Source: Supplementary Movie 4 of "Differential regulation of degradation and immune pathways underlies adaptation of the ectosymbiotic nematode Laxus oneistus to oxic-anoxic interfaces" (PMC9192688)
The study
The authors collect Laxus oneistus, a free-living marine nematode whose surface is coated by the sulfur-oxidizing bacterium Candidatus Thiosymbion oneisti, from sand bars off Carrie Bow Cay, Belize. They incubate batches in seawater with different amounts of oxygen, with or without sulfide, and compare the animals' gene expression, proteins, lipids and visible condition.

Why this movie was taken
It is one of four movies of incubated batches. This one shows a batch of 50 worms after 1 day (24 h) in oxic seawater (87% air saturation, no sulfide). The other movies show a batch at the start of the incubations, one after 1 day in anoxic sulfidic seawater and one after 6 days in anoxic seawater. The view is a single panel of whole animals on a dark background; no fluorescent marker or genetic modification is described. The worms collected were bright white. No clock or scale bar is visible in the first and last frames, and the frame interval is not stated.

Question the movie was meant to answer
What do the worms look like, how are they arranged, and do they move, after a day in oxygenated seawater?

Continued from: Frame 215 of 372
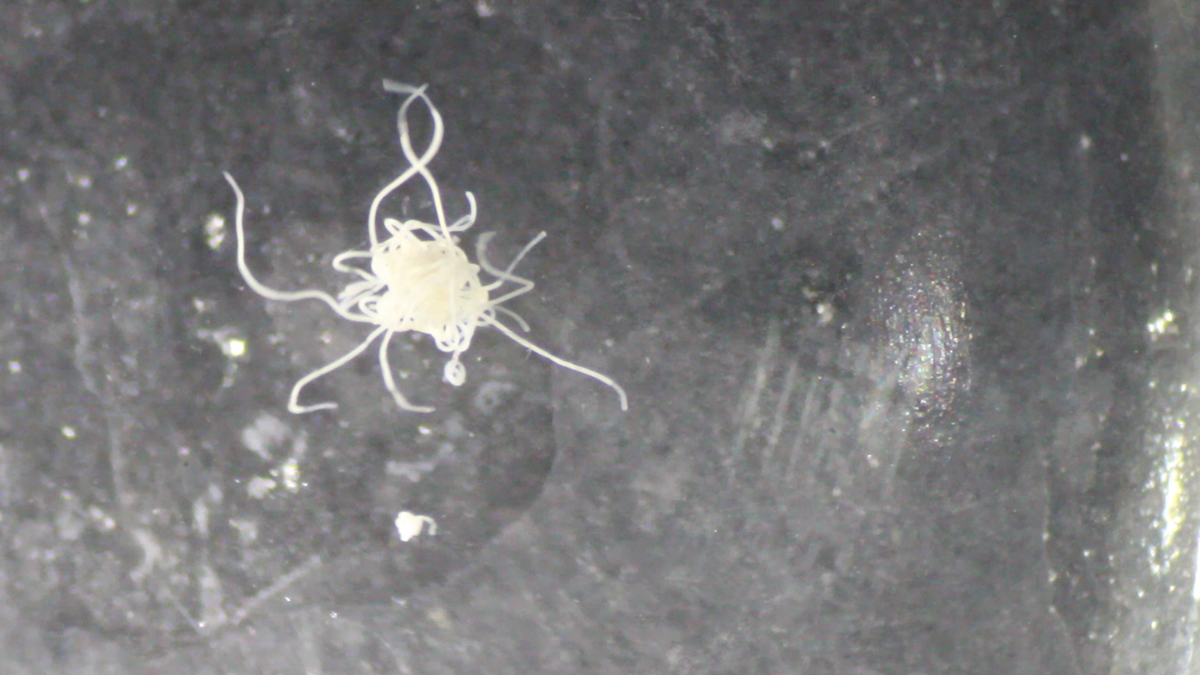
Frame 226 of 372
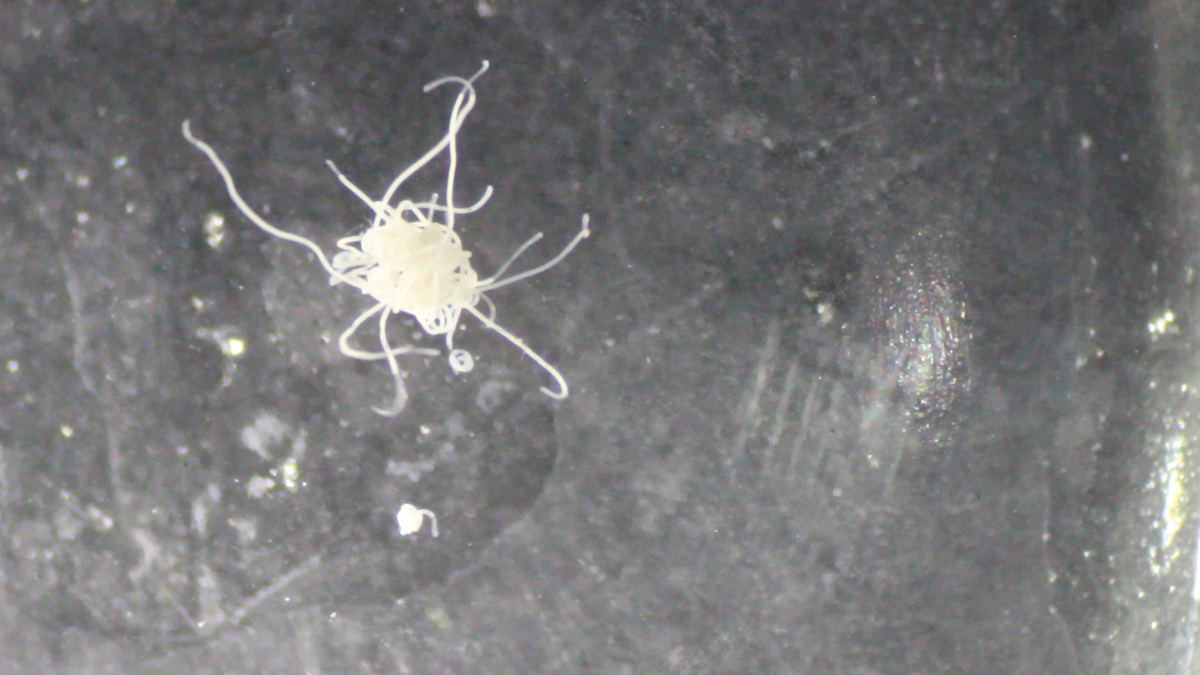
The crossed worms above the core slide along each other rather than locking: the gap between their two crossings closes, their front parts briefly run side by side, and the crossing shifts toward the tips. Their translucent ends then part, and one hooks back sharply. This weakens winding of free ends as a way to build the tangle, although friction may act more strongly among the packed trunks.

On the far flank, a doubled-back worm unfolds quickly into a nearly straight reach with a small hook at its tip. Below the core, one worm tightens its fold and passes its end across a neighbour, whose own tip reverses its curve, probably as muscle contraction switches sides. The lower worm reaching outward draws back as another lengthens opposite and a straight end emerges beside the upper pair. The core shifts slightly toward these extending worms, perhaps pulled by them.

The stalked coil stays wound throughout, so tight coiling can be a held posture amid active neighbours. The farther clump uncurls its projection again.

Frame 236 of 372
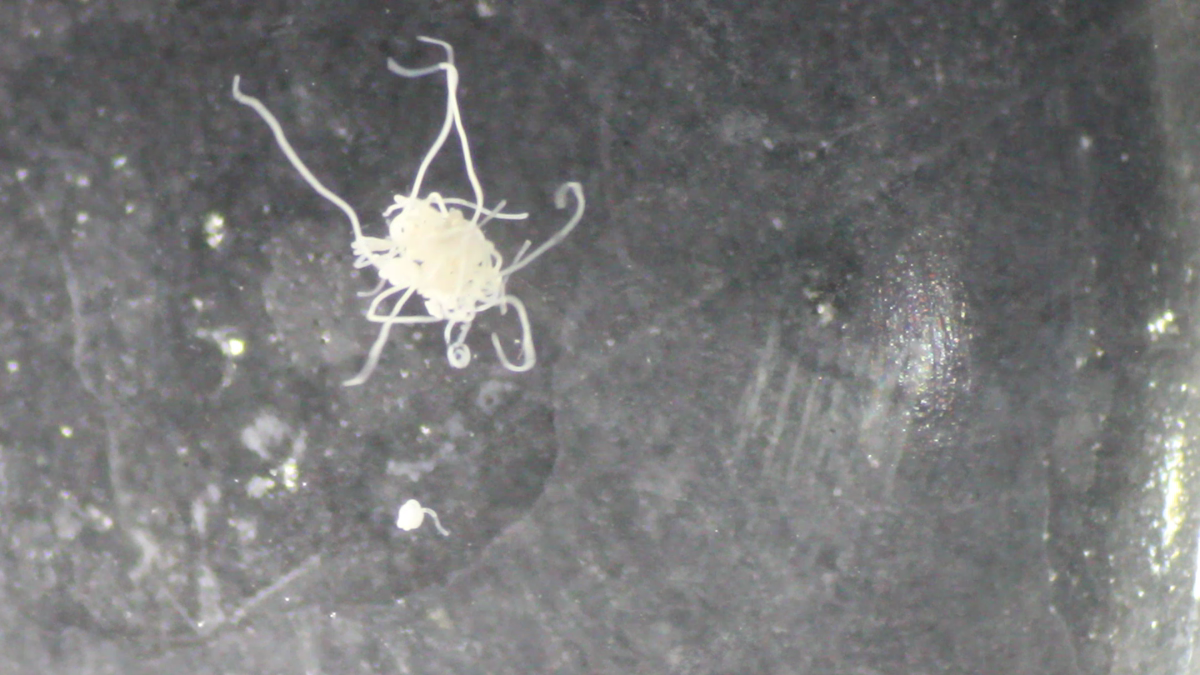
The group hauls itself toward the flank where worms have been reaching out. The core advances while the outstretched worm ahead keeps nearly the same reach, so its free length shortens, then its translucent end curls into a hook. This is what traction would look like, although pushing by worms behind could do the same. The long worm on the trailing side swings after the core, and a short end beside it withdraws. The stalked coil barely moves as the core passes, still wound, so its stalk probably has slack.

The lower reaching worm folds back quickly into a deep hook, then opens slightly, suggesting strong one-sided contraction followed by release. Its neighbour reverses its curved tip and straightens.

Above the core, the paired trunks come together and stay side by side, tips apart, so I was too quick to discount such contact as binding. The worms are known to secrete a symbiont-binding lectin, Mermaid; sticky coats could help, but that is a guess. The farther clump flexes its projection outward.

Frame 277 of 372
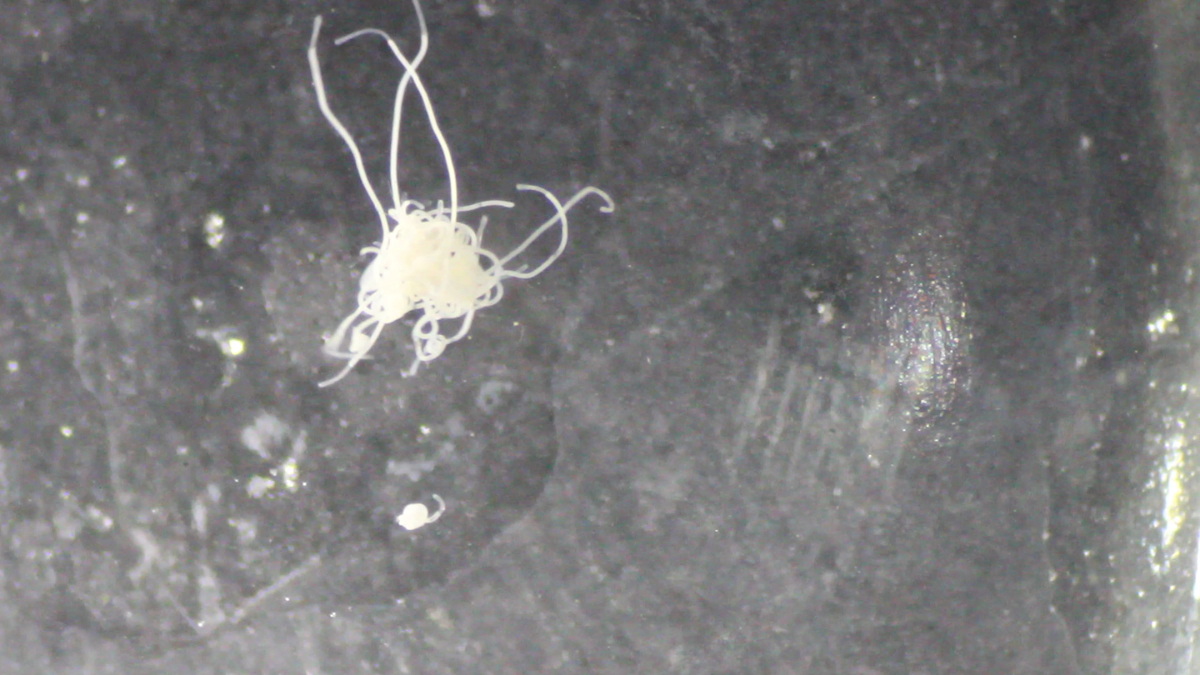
The tangle keeps its hold while its members repeatedly change heading, and the core's last advance is only partly kept: after shifting toward the upper worms it slips back toward the lower near flank, losing about half of its earlier sideways gain. Traction is therefore probably a shifting tug among worms, not coordinated travel. On the far flank, one worm straightens quickly into a long reach, then curls up and sweeps toward the upper side, while a short end beside it shoots out late into a straight, hook-tipped length.

The long near-flank worm swings alongside the upper pair but does not join it. The pair's trunks splay apart, leaving one crossing, which again weakens their contact as lasting adhesion.

Two compact coils now separate along the lower side, each on its own stalk, so I may have been treating two coiled ends as one. One is carried toward the near flank still wound. The farther clump swings its projection smoothly from one side to the other while its wound part stays put, suggesting alternating muscle contraction in a free front end with the rest held coiled, possibly as an anchor.

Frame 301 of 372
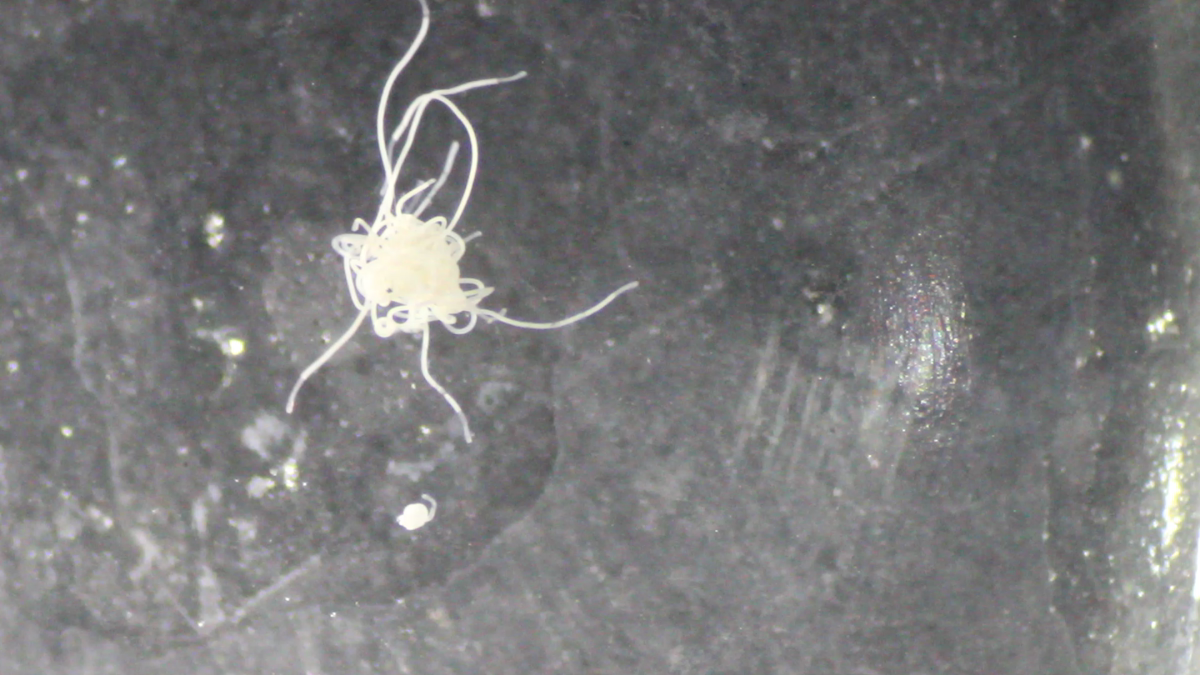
The worms trade places between reaching and withdrawing while the core stays bound, which suggests each controls its own bending rather than the group moving in concert. On the far flank, the curled worm unbends and swings past its neighbour into a long, smooth reach, while the previously outstretched worm doubles its tip back and withdraws quickly. Below, two hooked worms straighten into long reaches, perhaps by relaxing one side and sliding forward against neighbours in the core.

Above, the near-flank worm now swings in and lies alongside the upper trunks, so its earlier separation was temporary. The ends then spread apart, one arching back toward the core. Contact again brings worms together without holding their free parts, pointing to loops deeper in the core as the likelier hold.

One stalked coil stays wound until it is drawn against the core; the other is no longer distinct, either unwound or hidden. The farther clump curls its projection back in.

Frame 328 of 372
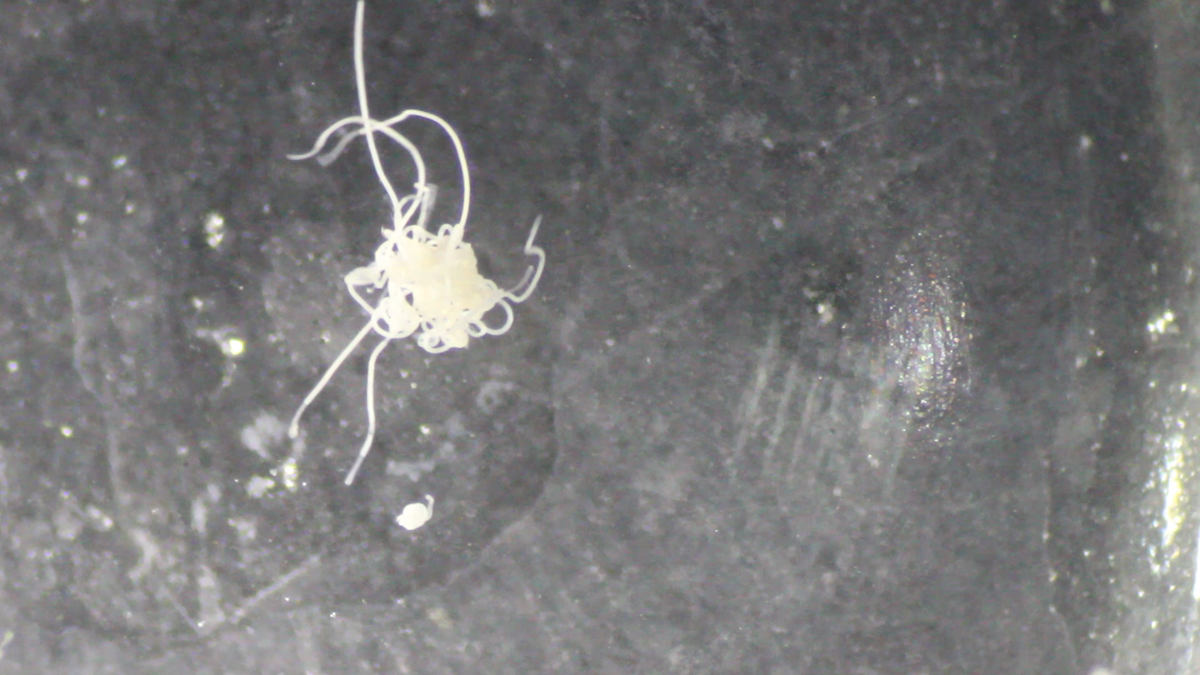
The worms change heading by bending their front ends first and letting the trunk follow, and a gradual bend can end in a sudden withdrawal. On the far flank, the outstretched worm slowly bows, hooks its tip and deepens into a C, then within about six frames is whipped back to a small loop against the core before pushing its end out again in a sharp kink. A strong one-sided contraction passing backward, combined with sliding into the core, would explain this.

Above the core, one worm lifts its tip, folds it over and sweeps across the long upright worm to the near flank. The arched worm's end then swings up beside it. They may be responding to touch, but both could be turning independently.

The lower worm hooks, then swings and straightens nearly parallel to its neighbour. Meanwhile the core shifts toward the far flank, although the worm reaching there has withdrawn; this fits unequal pulling, not coordinated travel. A compact coil bulges below and is then drawn in. The farther clump only slightly straightens and re-hooks its free end.

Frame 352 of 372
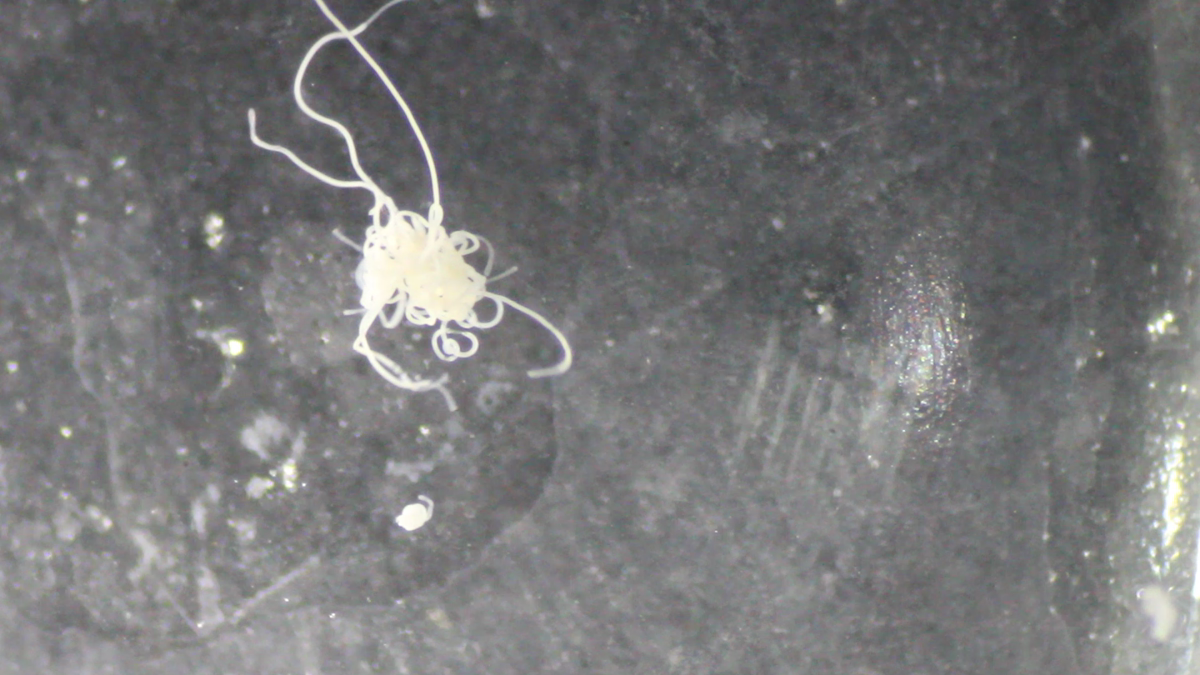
Two neighbouring worms now couple their free bodies. Below the core they swing together, lie side by side, then cross more than once and bend as a pair beneath the tangle, with only their translucent tips parting. This revives winding as a way for worms to bind through friction. They could also simply be curving the same way while overlapping, and the hold may not last.

On the far flank, the kinked worm unbends quickly into a full reach, sweeps its end downward and finally hooks its tip back.

Above, the arched worm straightens across the upright one, whose trunk folds into an S. Short translucent ends poke out around the core, probably heads of worms otherwise buried, suggesting that hidden members are active as well. This matches descriptions of the species, in which only the front-most part protrudes from such tight aggregations [PMC3294214]. A tight coil pushes out below and stays wound. The core drifts back toward the near flank, again consistent with shifting, unequal pulls.

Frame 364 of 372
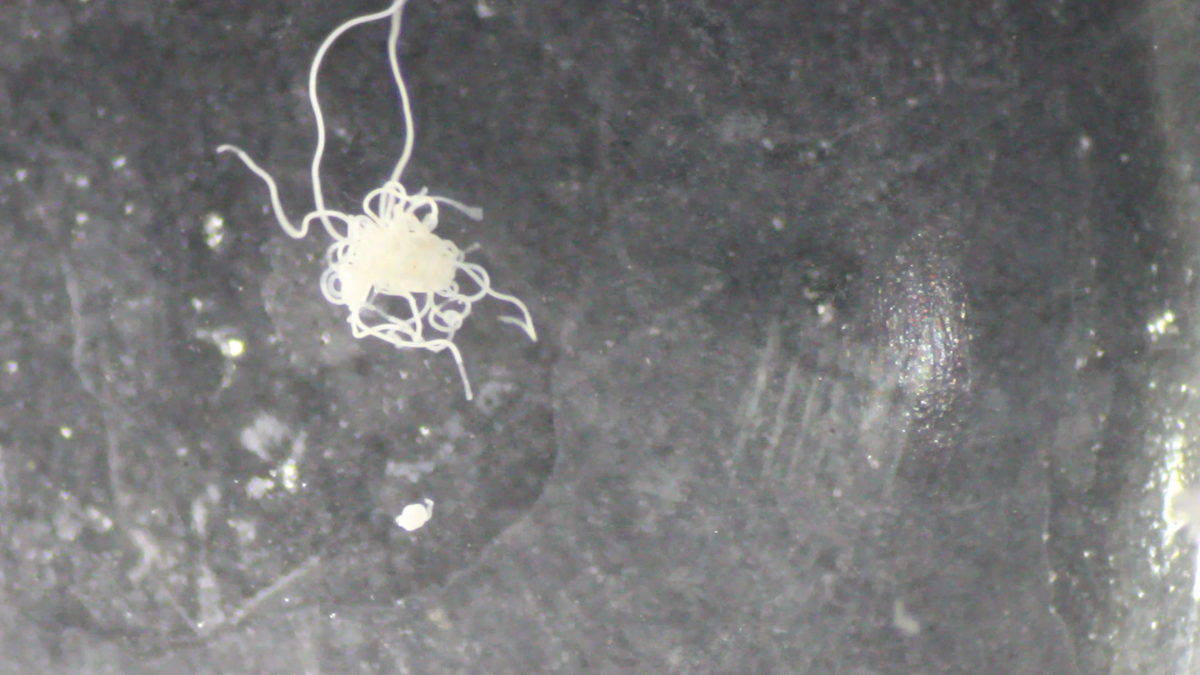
The paired worms below the core keep their crossings while the core moves away from them, so this contact outlasts a brief overlap. One translucent end slides out and straightens, the other is lost among the bodies, and new loops push down from the core until they bridge the gap to the pair. This is how interlacing could bind worms by friction, though I can't see which body passes over which or rule out adhesion.

On the far flank, the reaching worm folds its front into a sharp kink and draws inward, probably through strong one-sided contraction. Above it, a translucent end running along the core swings outward late and quickly. The near-flank worm deepens a bend near its base while its front sweeps out and hooks, so bending isn't confined to the head. Short ends beside it withdraw as loops bulge there.

The stalked coil stays wound, and the farther clump draws in its projection. After a day in oxygen, worms remain pale, active and bound together.

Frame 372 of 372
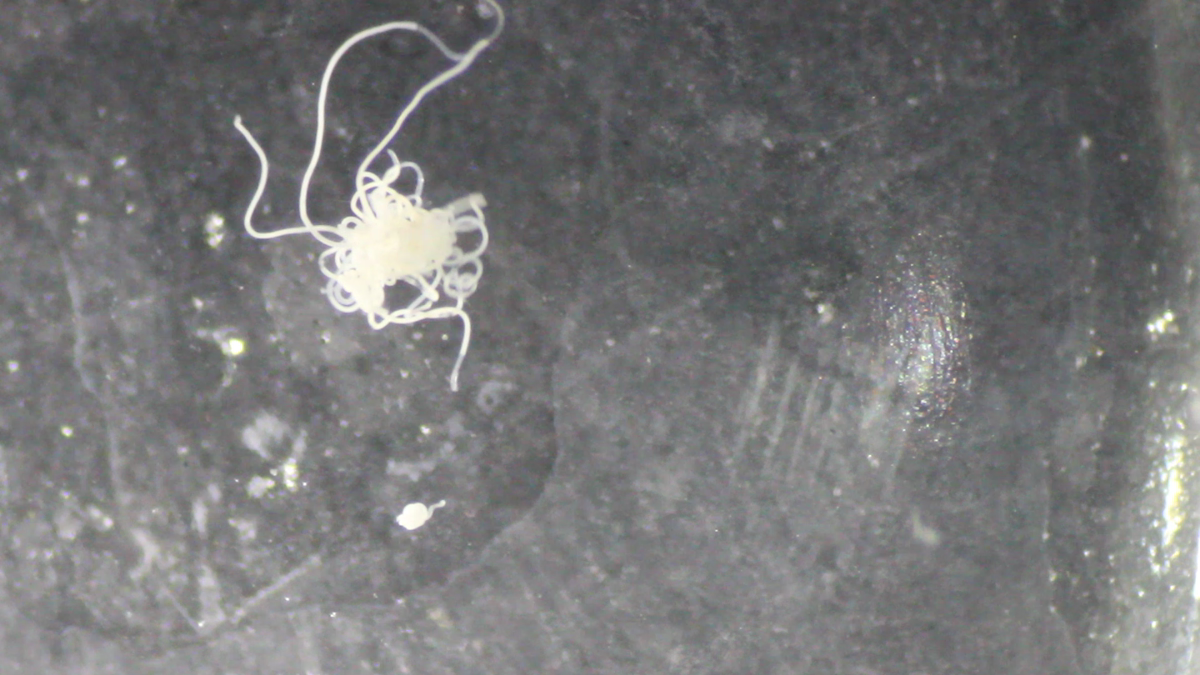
The tangle pulls its attached worms along, and the batch ends the movie still active and held together. The core shifts toward the upper worms and the crossed bodies beneath follow it at nearly the same spacing, so they are probably mechanically linked, by interlacing, adhesion or both.

On the far flank, the kinked worm whips its front upward and folds its long reach into a loop against the core within a few frames, probably by strong one-sided contraction plus sliding inward. A short end above curls down more gradually. Of the two long worms above the core, the one that had earlier been arched and then straightened leans toward that flank; its front stays crossed with that of the formerly upright worm, which now arches over. Both fronts show an abrupt change from white trunk to translucent end, the coat boundary expected behind the symbiont-free front of this species [PMC3294214]. The farther clump extends its projection again.

After a day in oxygen without sulfide, visible worms bend vigorously and look pale, so neither paralysis nor obvious coat loss is evident. Symbiont activity, sulfur content and the buried worms' condition remain unseen.

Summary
*Laxus oneistus* is a muscular nematode wearing a coat of *Thiosymbion*. Known work shows that the bacteria oxidize sulfide and store sulfur, which helps make the worms white. After a day with oxygen but no sulfide, the host could probably respire aerobically while its symbionts drew on stored sulfur; neither process is visible. Times are frame numbers because the interval is unknown.

At frame 1 most worms form one tangle, with a detached worm and a farther clump nearby; the clump proves to be a coiled worm, or more than one, with a free end that keeps bending. By frame 44 worms reach out, bend and withdraw while the core rounds up. A tangle worm meets the detached worm by frame 113; several bodies surround it by 174, the core moves onto it, and it is probably incorporated by 199. From 215 to 328 worms extend, hook and reverse individually while the core shifts back and forth, as expected from unequal pulling. Crossed bodies persist below the core at 352–364 and follow it by 372. The group never disperses.

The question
The visible worms are pale, opaque and smooth in outline, often with greyer, translucent ends. They lie mainly in one compact tangle of looped trunks with free parts radiating outward; one small coiled clump stays apart. They move vigorously: compare frames 1, 113, 215, 301 and 372, with fast withdrawals at 317–323 and 364–372 and a fast reach at 199–203. The movie answers movement and arrangement clearly for exposed worms, but appearance only partly: I can't count 50 animals, assess buried ones or measure whiteness.

The companion movies add a partial comparison. The batch at the start also forms one dense, active tangle with a coiled worm beside it, so neither clustering nor coiling needs a day in oxygen. The batch after a day in anoxic sulfidic water moves too, but in a visibly looser tangle; the six-day anoxic batch also moves, in loose knots, filmed closer up. Lighting, magnification and possibly frame interval differ, and each condition is one batch, so these movies can't rank colour or speed or show that oxygen tightens the tangle.

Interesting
1. Free ends are translucent, with an abrupt boundary behind them (frames 146, 174, 372). They are very probably symbiont-free heads: in this species the coat covers everything but an anterior stretch, up to a tenth of body length in males [PMC3294214]. Similar ends appear in the anoxic sulfidic batch, so they aren't a sign of coat loss in oxygen. That they are used for probing is an inference from how they lead bends. Higher magnification would confirm the head, and symbiont-specific FISH the bare cuticle.

2. The tangle apparently gains a worm (113–199) and loses none that I could follow, although many free crossings come apart. The species is described as curling around itself and other worms by seeking contact, with only the front protruding [PMC3294214], which fits this arrangement well. Deep interlacing could then hold trunks by friction, with sticky coats also possible. In blobs of freshwater annelids, entanglement varies with oxygen, clumping may limit exposure to excess oxygen, and a few outstretched worms can drag the group [PMC10523214]; whether any of this applies here is unknown. Confidence in retention is moderate, in mechanism low. Filming matched batches at several oxygen levels, with inert threads as contact controls, would separate these explanations.

3. Some coils stay wound while carried by neighbours (187–236), and the isolated clump flexes its projection while its other part stays coiled (236–277). Coiling fits the known contact-seeking habit and may be an actively held posture, perhaps an anchor. I'm moderately sure the posture persists, but its function is a guess. Filming single worms with and without sand or a muscle relaxant would test it.

